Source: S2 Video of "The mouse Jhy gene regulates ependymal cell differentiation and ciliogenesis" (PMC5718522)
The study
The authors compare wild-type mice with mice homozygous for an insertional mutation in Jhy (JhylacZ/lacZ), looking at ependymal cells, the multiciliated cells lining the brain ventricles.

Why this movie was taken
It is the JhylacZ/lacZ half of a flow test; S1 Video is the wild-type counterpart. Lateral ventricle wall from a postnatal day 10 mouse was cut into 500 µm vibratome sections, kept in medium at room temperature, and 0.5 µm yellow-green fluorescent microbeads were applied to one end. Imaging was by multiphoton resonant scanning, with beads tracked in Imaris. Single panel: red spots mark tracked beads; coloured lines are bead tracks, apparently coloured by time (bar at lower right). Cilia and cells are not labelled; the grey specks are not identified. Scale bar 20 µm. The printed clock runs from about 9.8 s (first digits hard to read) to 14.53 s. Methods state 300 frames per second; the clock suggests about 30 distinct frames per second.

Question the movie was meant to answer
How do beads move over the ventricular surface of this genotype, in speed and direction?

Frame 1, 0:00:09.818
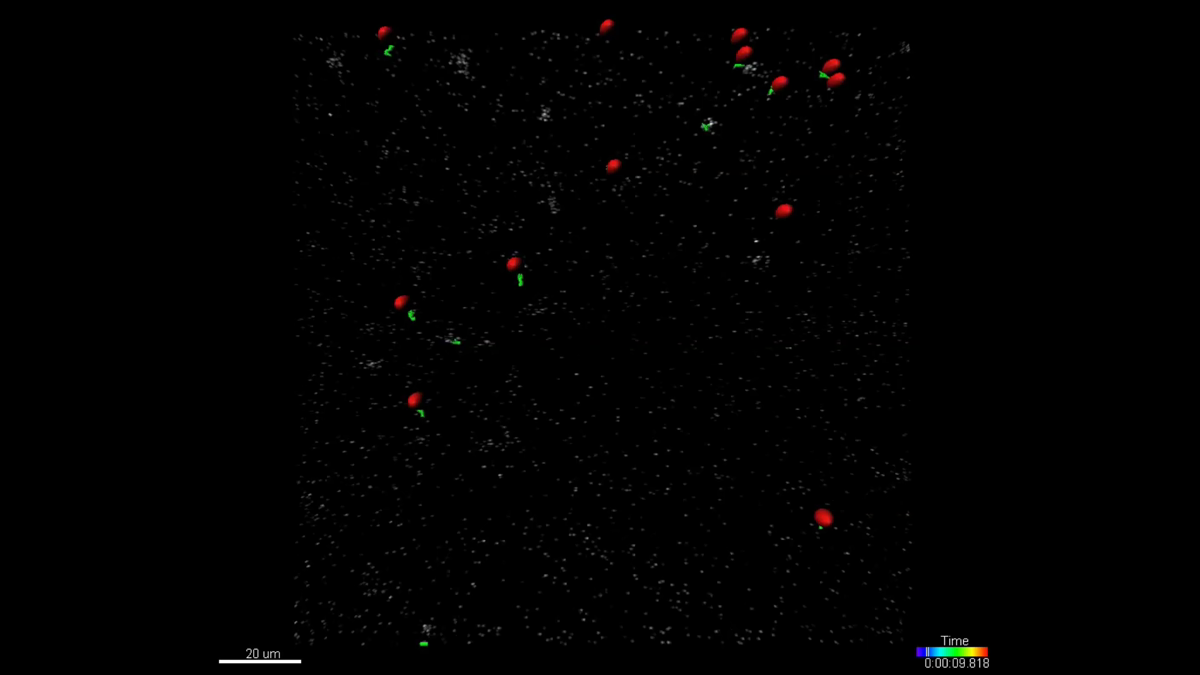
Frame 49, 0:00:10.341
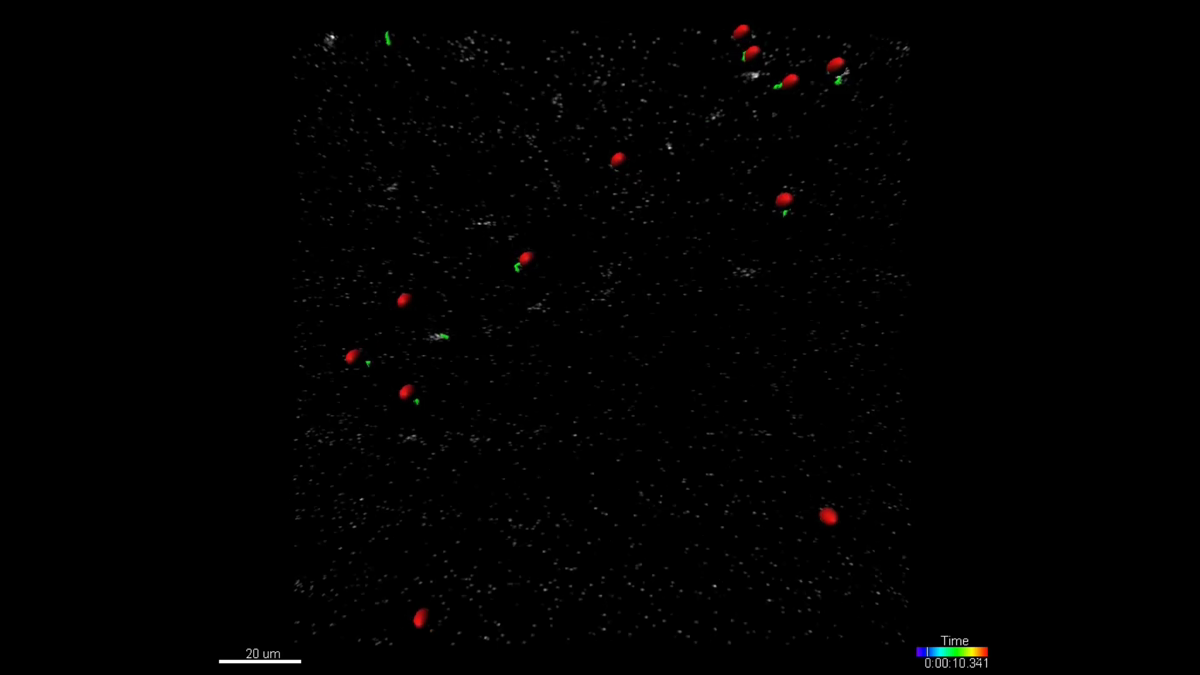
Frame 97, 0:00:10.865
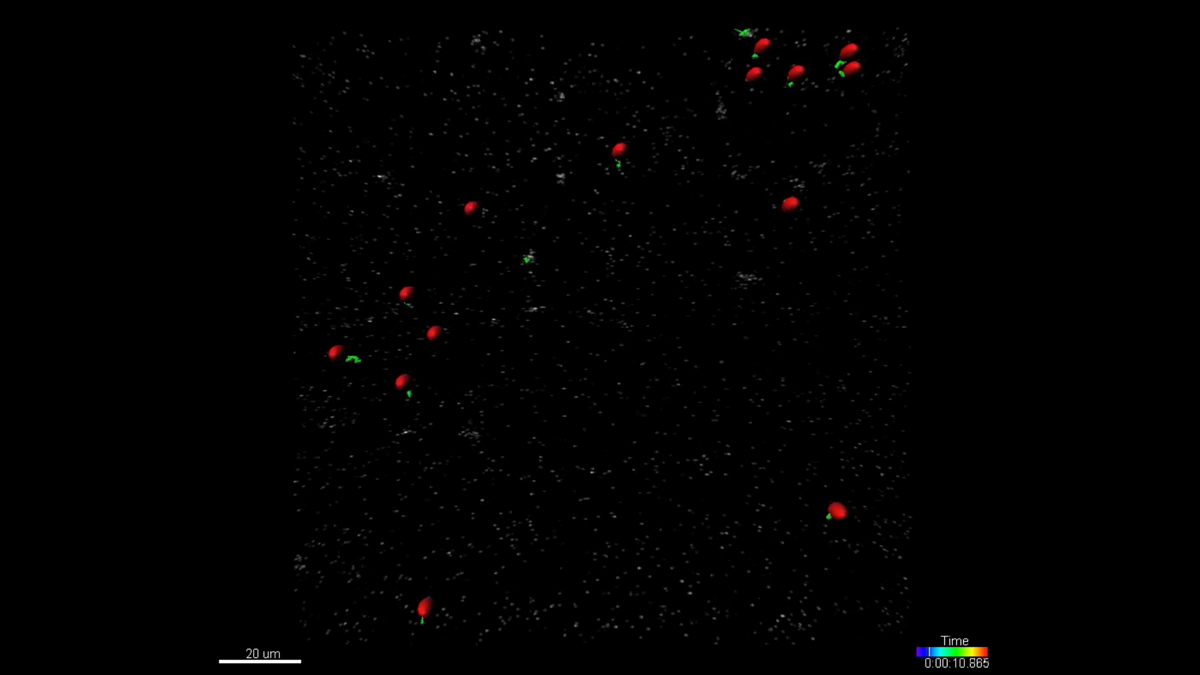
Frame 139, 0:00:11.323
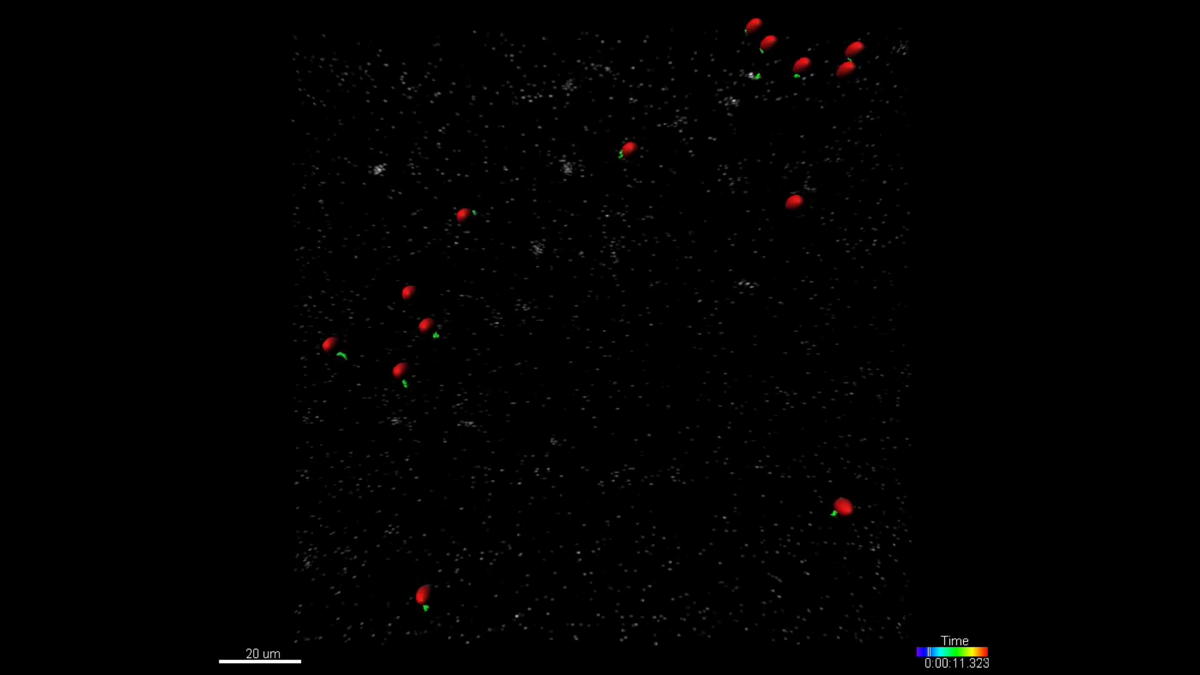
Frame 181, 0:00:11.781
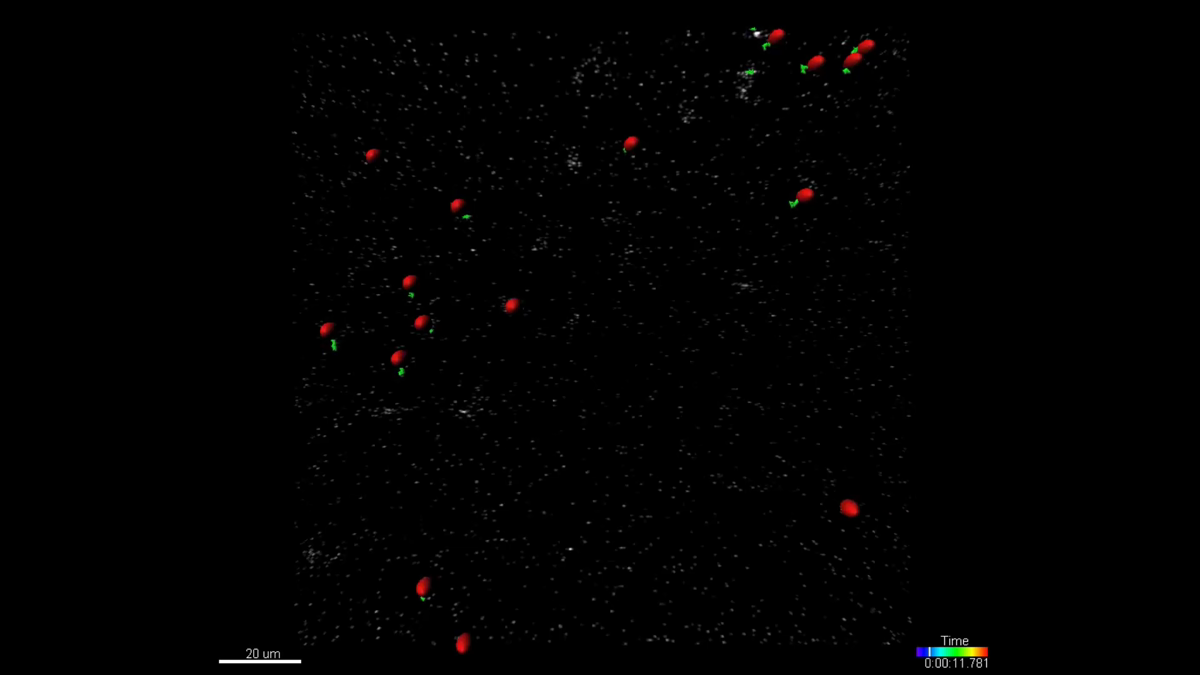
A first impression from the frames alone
Two near neighbours are pulled apart in opposite directions, as if a stagnation point lay between them. At the start the bead below the cluster and the dim patch that later becomes the retreating bead appear only about 10-15 µm apart. By the end the first has moved toward the cluster edge and outward, the other back toward the field interior, and they are about 45-50 µm apart. Two diffusing beads would separate by only about 4 µm per axis in that time. A weak uniform drift cannot do this; it needs strong local strain or reversed flow at different depths. Opposed pumping by adjacent patches of mutant ependymal cells would create such a point, but a passive eddy at the slice edge or a return flow above the wall would too. The notes describe the retreat and the fan separately, not this pair separation.

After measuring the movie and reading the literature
Beads slide past each other in two layers
Two neighbouring beads over one mutant brain-ventricle wall do move apart in opposite directions, but bead-image shape suggests that they ride in two fluid layers at different depths sliding over each other, not on either side of a stagnation point.

Ependymal cilia sweep fluid along the ventricle wall. In the wild-type movie all 38 recovered tracks run within about 14 degrees of one another at roughly 95 µm/s. In the single Jhy-mutant movie beads creep, and the first reader saw two neighbours pulled apart as if a stagnation point lay between them.

What cannot be tested comes first. There is no z-stack, no second mutant movie and no view of the cilia. Depth is therefore inferred, and the cause is untested.

The separation is real. The dim early patch is the later retreating bead, and the pair goes from 13.7 to 49.3 µm apart in 4.9 s, well beyond diffusion at the measured mobility.

A stagnation point in one plane fits poorly. Two families of beads cross the same ground, passing 7-11 µm apart in opposite directions at the same moment. Their images also differ. Of 22 beads with a fitted shape, 10 are upright and 12 flat; 10 of 10 upright go right and 11 of 12 flat go left. An astigmatic microscope gives such shapes on opposite sides of focus. Across all 34 classifiable beads, same-shape neighbours within 25 µm are never opposed (0 of 31 pairs), while different-shape neighbours are opposed in 23 of 40. The contrast survives removal of the reported pair and restriction to the central region where both classes mix (0 of 19 against 21 of 27). In wild type, beads with either halo type move the same way, so direction alone does not create the shape.

Some results go against this. Three of 34 beads break the rule. Some faint segments have intermediate shapes. The outgoing bead of the pair is always hidden under its marker; its upright reading was partly caused by a neighbour and, corrected, is only weakly upright. So the layered field is better supported (about 0.85) than this bead's place in it (about 0.75). A wider eddy within one layer is not excluded.

The source paper calls the motion irregular and without consistent direction. Fig 7B probably draws both tracks on one plane, without layers. The nearest paper I opened reports ventricular microflows of differing direction and credits domains of cells; what is left as new is the sorting by a depth-like image shape in this one movie. Rotatory beating without Jhy is known, but nothing here ties it to either layer.

The ordinary reading is recirculation over a weakly pumping slice. The useful caution, for this movie, is that some apparent disorder may be two orderly layers seen in projection. Calibrated z-resolved tracking would decide.

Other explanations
1. In-plane stagnation point at one depth: about 0.08. For: smooth separation. Against: antiparallel passing at 7-11 µm, and 0 of 31 same-shape neighbour pairs opposed. Within the flat class alone, bead 7 and bead 14 do move apart, but about 55 µm from each other, so a wider eddy inside that layer is not excluded.
2. Diffusion or identity swap: <0.01.
3. Rendering artefact, drift or parallax: about 0.02; a shared shift cannot move neighbours oppositely, the image frame stays fixed and the marker sits on the patch.
4. Shape reflects smear or field position, not depth: about 0.05. Motion per frame is about 0.15 µm; the association holds in the overlap box, and wild-type beads of both halo types move alike.
5. Driver (untested): passive return flow, slice-edge eddy or convection after bead addition, versus patchy pumping by mutant cells. This movie cannot separate them; I favour passive recirculation, about 0.7, as inference.

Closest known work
PMC11870595 (bioRxiv 2025; opened), nearest: bead tracks on lateral-ventricle explants show local microflows that deviate from the main stream, in wild type and nNOS knockout, credited to domains of aligned cells. Same: nearby bead streams with different directions. Differs: in-plane domains, no depth layers in the passages read. Left as new: in one Jhy-mutant movie, opposed neighbours sort by a depth-like image shape.
PMC12979858 (EMBO Rep 2025; opened): Jhy deficiency disrupts distal central-pair microtubules and gives rotatory beats; no bead-flow layers in the passages read. Possible driver only.
PMC7200650 (coral ciliary vortices; abstract only): ciliary recirculation above a surface, other tissue.
PMC5678121 (Xenopus skin flow by OCT; opened): no match for recirculation, vortex, opposite or return flow.
PMC5718522 (source; opened): plots tracks without layers.

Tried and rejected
Red-marker-only tracking broke the retreating bead's history; replaced by grey plus red. Brightness and radial half-width did not separate the families. First shape script failed. The first halo value for the outgoing bead (-0.62) was inflated by a neighbouring bead and is replaced by the one-sided reading. The first class test left out weak-halo beads 6 and 13; with them one more exception appears. Not testable: z position, second mutant slice, cilia under the spot. Not tested: shape change against turning within a track.

